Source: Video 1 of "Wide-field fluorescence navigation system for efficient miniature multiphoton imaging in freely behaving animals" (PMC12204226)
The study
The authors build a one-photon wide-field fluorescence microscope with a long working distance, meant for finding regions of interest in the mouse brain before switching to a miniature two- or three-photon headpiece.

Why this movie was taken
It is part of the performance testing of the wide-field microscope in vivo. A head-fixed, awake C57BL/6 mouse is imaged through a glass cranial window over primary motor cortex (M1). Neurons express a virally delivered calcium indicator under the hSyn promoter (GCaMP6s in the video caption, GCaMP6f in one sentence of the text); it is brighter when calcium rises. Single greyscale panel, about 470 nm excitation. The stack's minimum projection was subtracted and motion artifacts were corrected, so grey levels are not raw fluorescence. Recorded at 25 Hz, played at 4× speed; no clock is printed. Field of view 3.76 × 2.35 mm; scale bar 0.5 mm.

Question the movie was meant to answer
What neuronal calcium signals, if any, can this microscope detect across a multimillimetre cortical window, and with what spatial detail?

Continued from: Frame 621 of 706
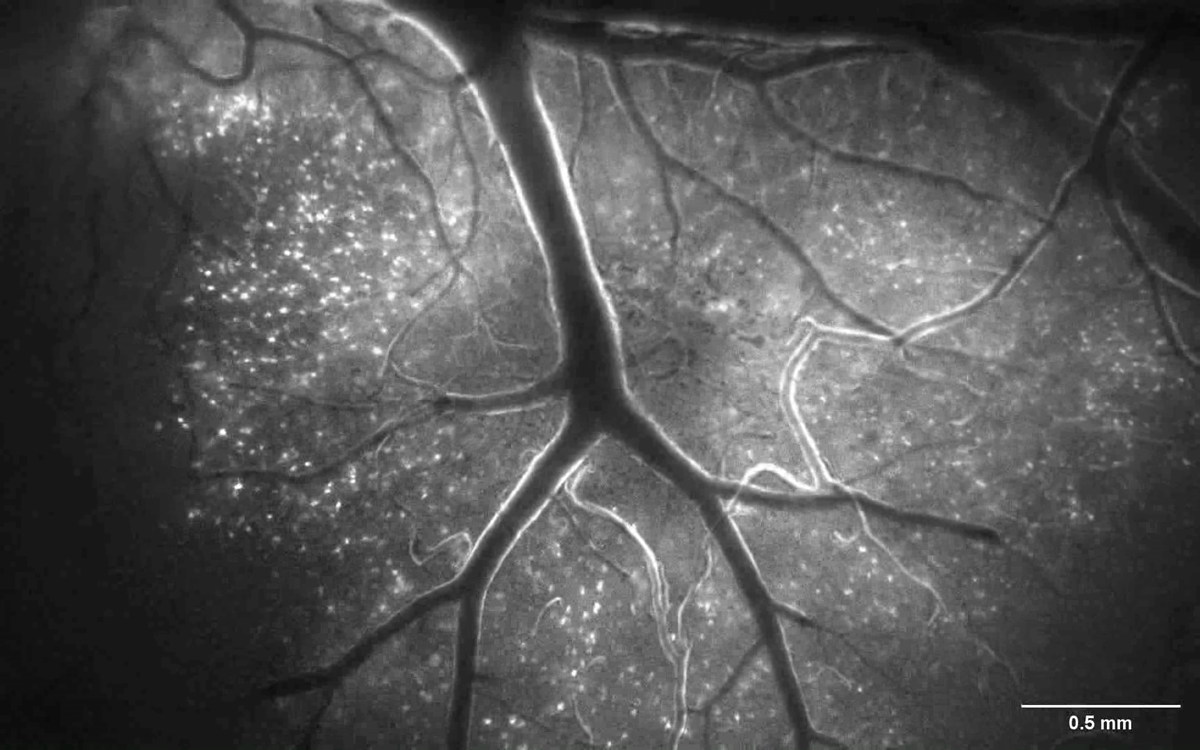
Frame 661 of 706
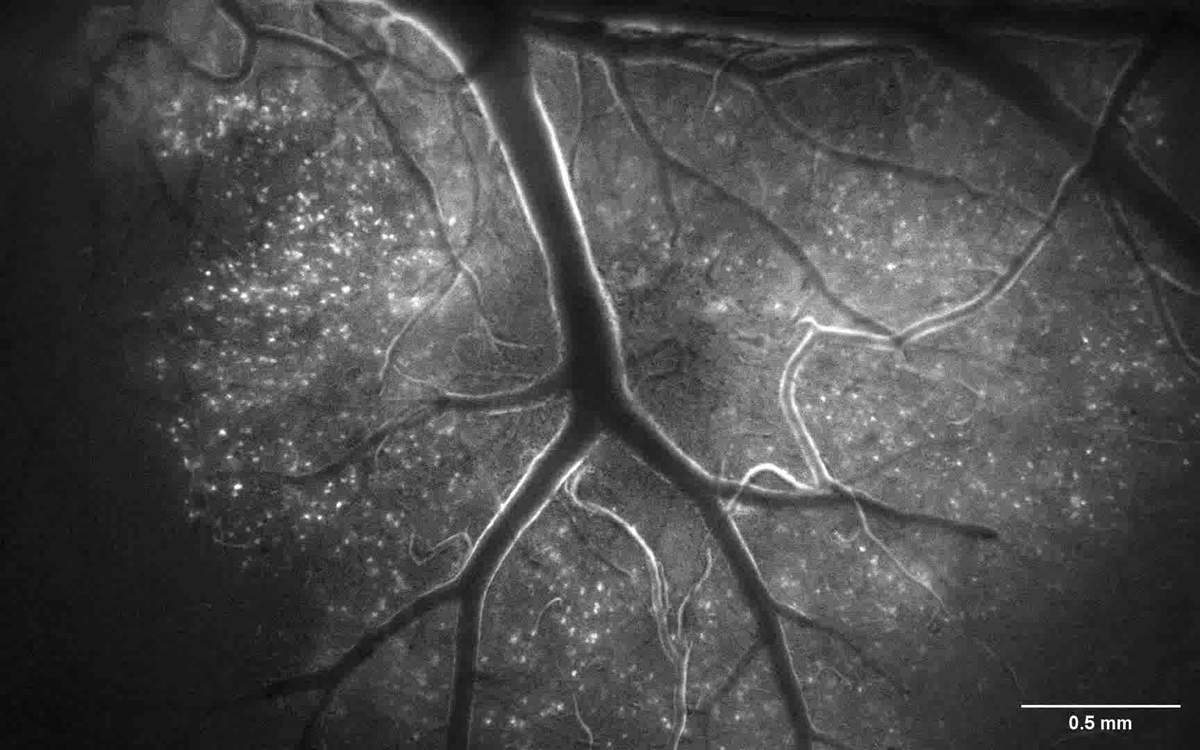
The broad co-activity passes its peak, and calcium probably starts to fall in both territories. Over about 1.6 s (6.4 s if frames were skipped), neuropil around the looping vessel holds or rises slightly at first. From about midway its glow sinks on the vein-facing side and above the far arm. In the dense patch the surrounding glow and the top cluster weaken, and somata between the lower vein branches fade, yet many cell bodies near the patch centre and beyond the loop remain distinct. Shared input ending while somata still hold calcium would fit, as suggested earlier.

Unlike the earlier swings, both sides dim together, so a common drive such as arousal is plausible, but so is a field-wide optical change. Coarse compression texture appears during the decline, and a final refresh deepens the dark tissue beside the vein, so the size of the fall is uncertain.

The loop keeps its calibre and bright edges, giving no clear sign of delayed filling with blood.

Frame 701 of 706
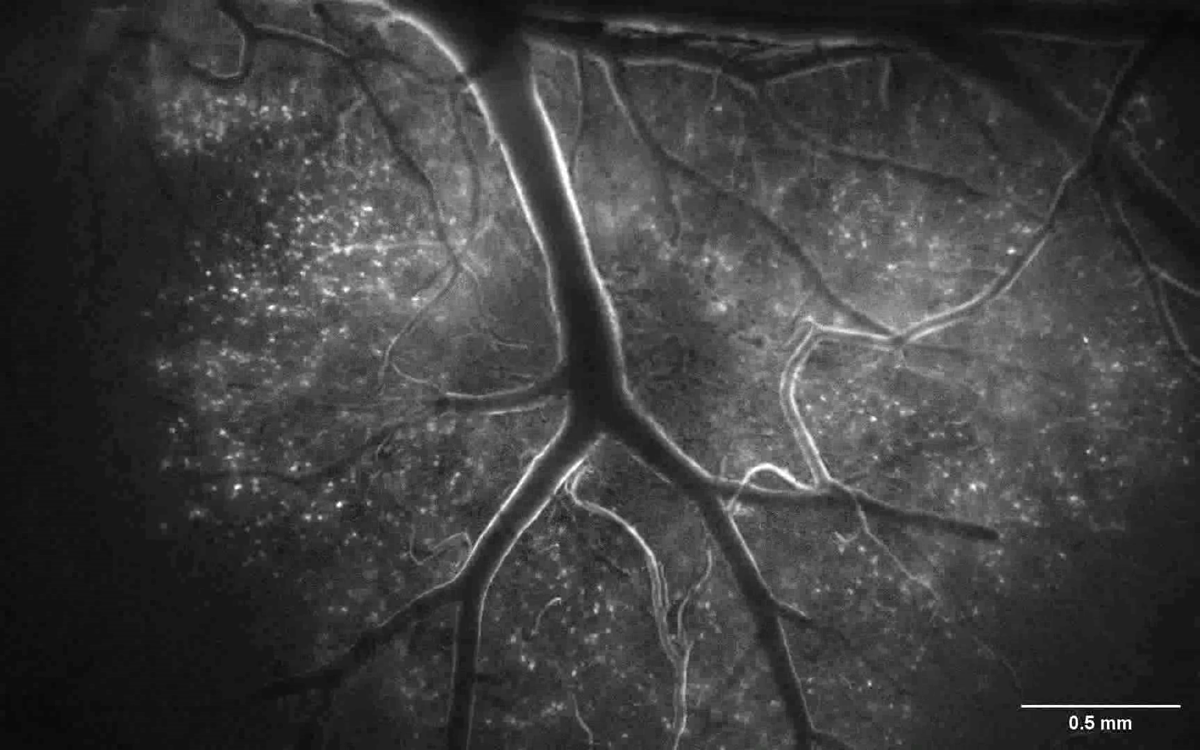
Calcium keeps falling across the cortex by the end, but only after a brief rebound, and the two territories do not decline together. Over about 1.6 s (6.4 s if frames were skipped), somata in the dense patch, past its side branch and between the lower vein branches fade, most clearly past the side branch. Neuropil around the looping vessel instead brightens through the first half, somata inside the loop peak with it, and both subside later. This staggered timing favours local differences in input over the field-wide optical change considered at frame 661, and suggests that the shared decline there was not one synchronous shutdown.

Many somata inside and beyond the loop outlast the glow, and a core of cells in the dense patch stays distinct. Calcium lingering in cell bodies after shared input ends would fit, though strong expression could also keep them visible.

Late in the interval the tissue darkens on both sides of the vein, partly in one step where the compressed image refreshes. Decline before and after that step shows that calcium was already falling. The looping vessel continues to narrow slightly, from about 36 to 35 µm, as it recovers from its dilation.

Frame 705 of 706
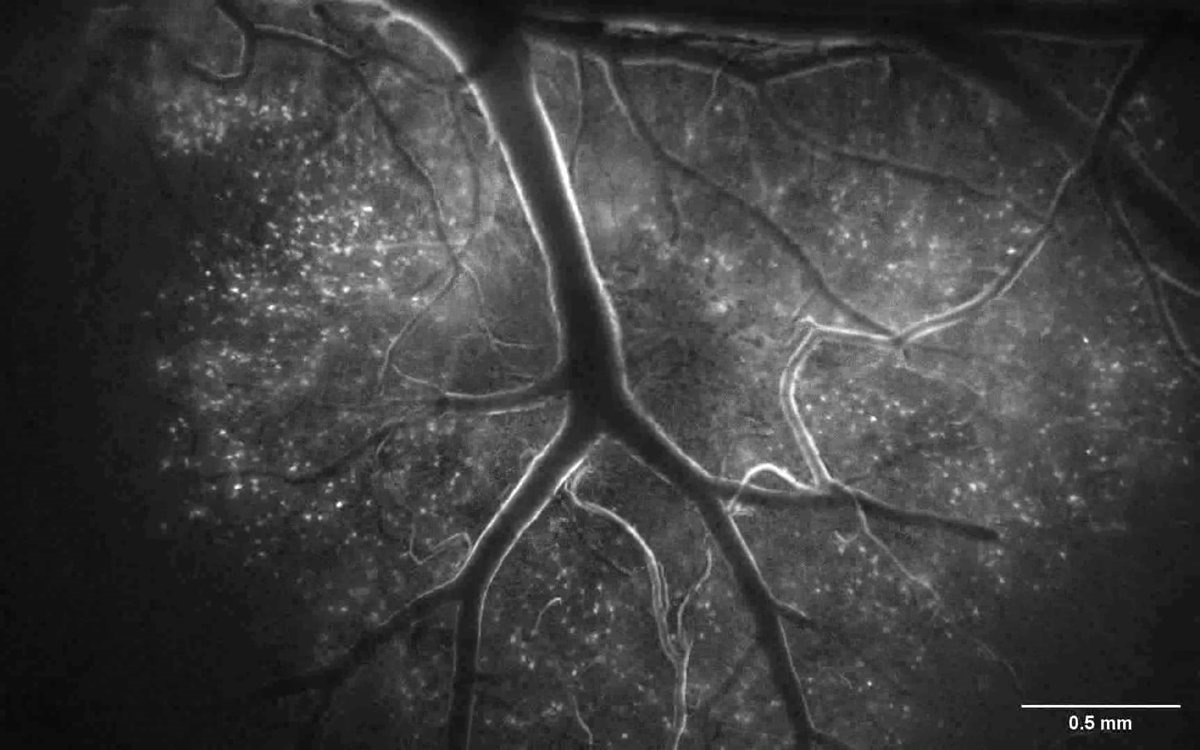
The neuronal population shows no clear new calcium transient as the recording ends. The same somata stay distinct in the dense patch, between the lower vein branches and beyond the looping vessel. Four frames span about 160 ms (640 ms if frames were skipped), so calcium still bound to GCaMP6 could sustain much of this signal without new spikes.

Overall tissue brightness is unchanged. The glow eases slightly in the dense patch and between the lower vein branches and holds across the vein. The neuropil loss at frame 701 does not rebound, which supports a real fall in calcium there rather than a passing image artefact. The vein and loop show no new vascular response.

Across the movie, cell-sized signals and shifting regional activity are visible over millimetres, and the looping arteriole visibly constricts and dilates. Haze and blood absorption still limit attributing small changes to individual neurons.

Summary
Motor cortex neurons report firing as GCaMP6 fluorescence: calcium entering during spikes brightens cell bodies, while axons and dendrites, mixed with out-of-focus cells, make the diffuse glow. Times assume every frame was kept; multiply by four if playback skipped frames. Bright cells take about 58 frames (median) to fall by half, 2.3 s against 9 s, which favours the shorter scale for GCaMP6s, although continued firing also slows the decay.

The dense patch beside the large vein begins bright, and the cortex dims by about 2.4 s. A brief shared glow follows (2.7–3.4 s), then a slower one peaking near 5.7 s. By 7 s the patch centre is raised while cells beyond the looping vessel have faded; by 8 s the loop territory glows. The patch fades by 11 s, and small groups within it brighten by 15 s. Activity moves toward the loop by 18 s. From about 20 s many neurons in the patch and between the lower vein branches become active together, and near 24–25 s the loop territory joins them. Calcium then declines, at different times in different regions, until the end at 28 s. The looping arteriole narrows, dilates near 6–7 s, narrows again, and dilates most from about 19–23 s. Behaviour is not shown.

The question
The movie answers this largely. The microscope detects compact signals about 15–20 µm across, consistent with single cell bodies, on both sides of the vein and across more than 2 mm (frames 1, 571, 705). Individual spots rise and fall over seconds against their own surroundings, and regional change is clear: the patch centre at 173, the loop territory at 457, the broad recruitment at 571 and both territories at 621. Opposite regional changes support real calcium signals over bleaching or uniform illumination. The same images resolve arteriole calibre changes of a few micrometres.

It does not show that each spot is one neuron or that each flicker is firing. Scattered haze, blood absorption and compression overlap with small signals. Near-uniform one-step rises (67, 207, 573) cannot be assigned to calcium or optics, and the brief dome of glow just before 469 is probably not calcium. Spike timing and depth remain unresolved.

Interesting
1. Somata in the patch, past its side branch and between the lower vein branches rise and fall together, while those inside and beyond the loop form a second, looser group. The groups are sometimes opposed (457, 539) and sometimes active together (621), so separate inputs with an occasional common drive fit better than mutual inhibition. Confidence is moderate for the grouping, low for the cause. Regional traces with limb, whisker and pupil tracking could test this.

2. The looping arteriole widens by about 12% near 173 and about 20% by 539, while the large vein changes by about 1%. The first dilation lags a shared glow, as neurovascular coupling predicts; the second starts before most patch somata brighten and while cells beyond the loop fade, so movement or arousal may drive both. Locomotion dilates cortical arteries in awake mice (PMC7556878). Confidence is moderate to high for the calibre change, low for its trigger. A blood-plasma dye with movement and pupil tracking would test it.

3. Neuropil glow sometimes fades before cell bodies (85, 205, 661), and compact groups brighten within the patch (369). Input may end before somatic calcium clears, and neighbours may share local drive. Confidence is low to moderate, because scatter and blood absorption affect haze most: vessel changes alone can mimic activity signals (PMC12119086). Two-photon imaging of the same cells, with axonal and soma-targeted indicators and an activity-independent fluorophore, would test these ideas.

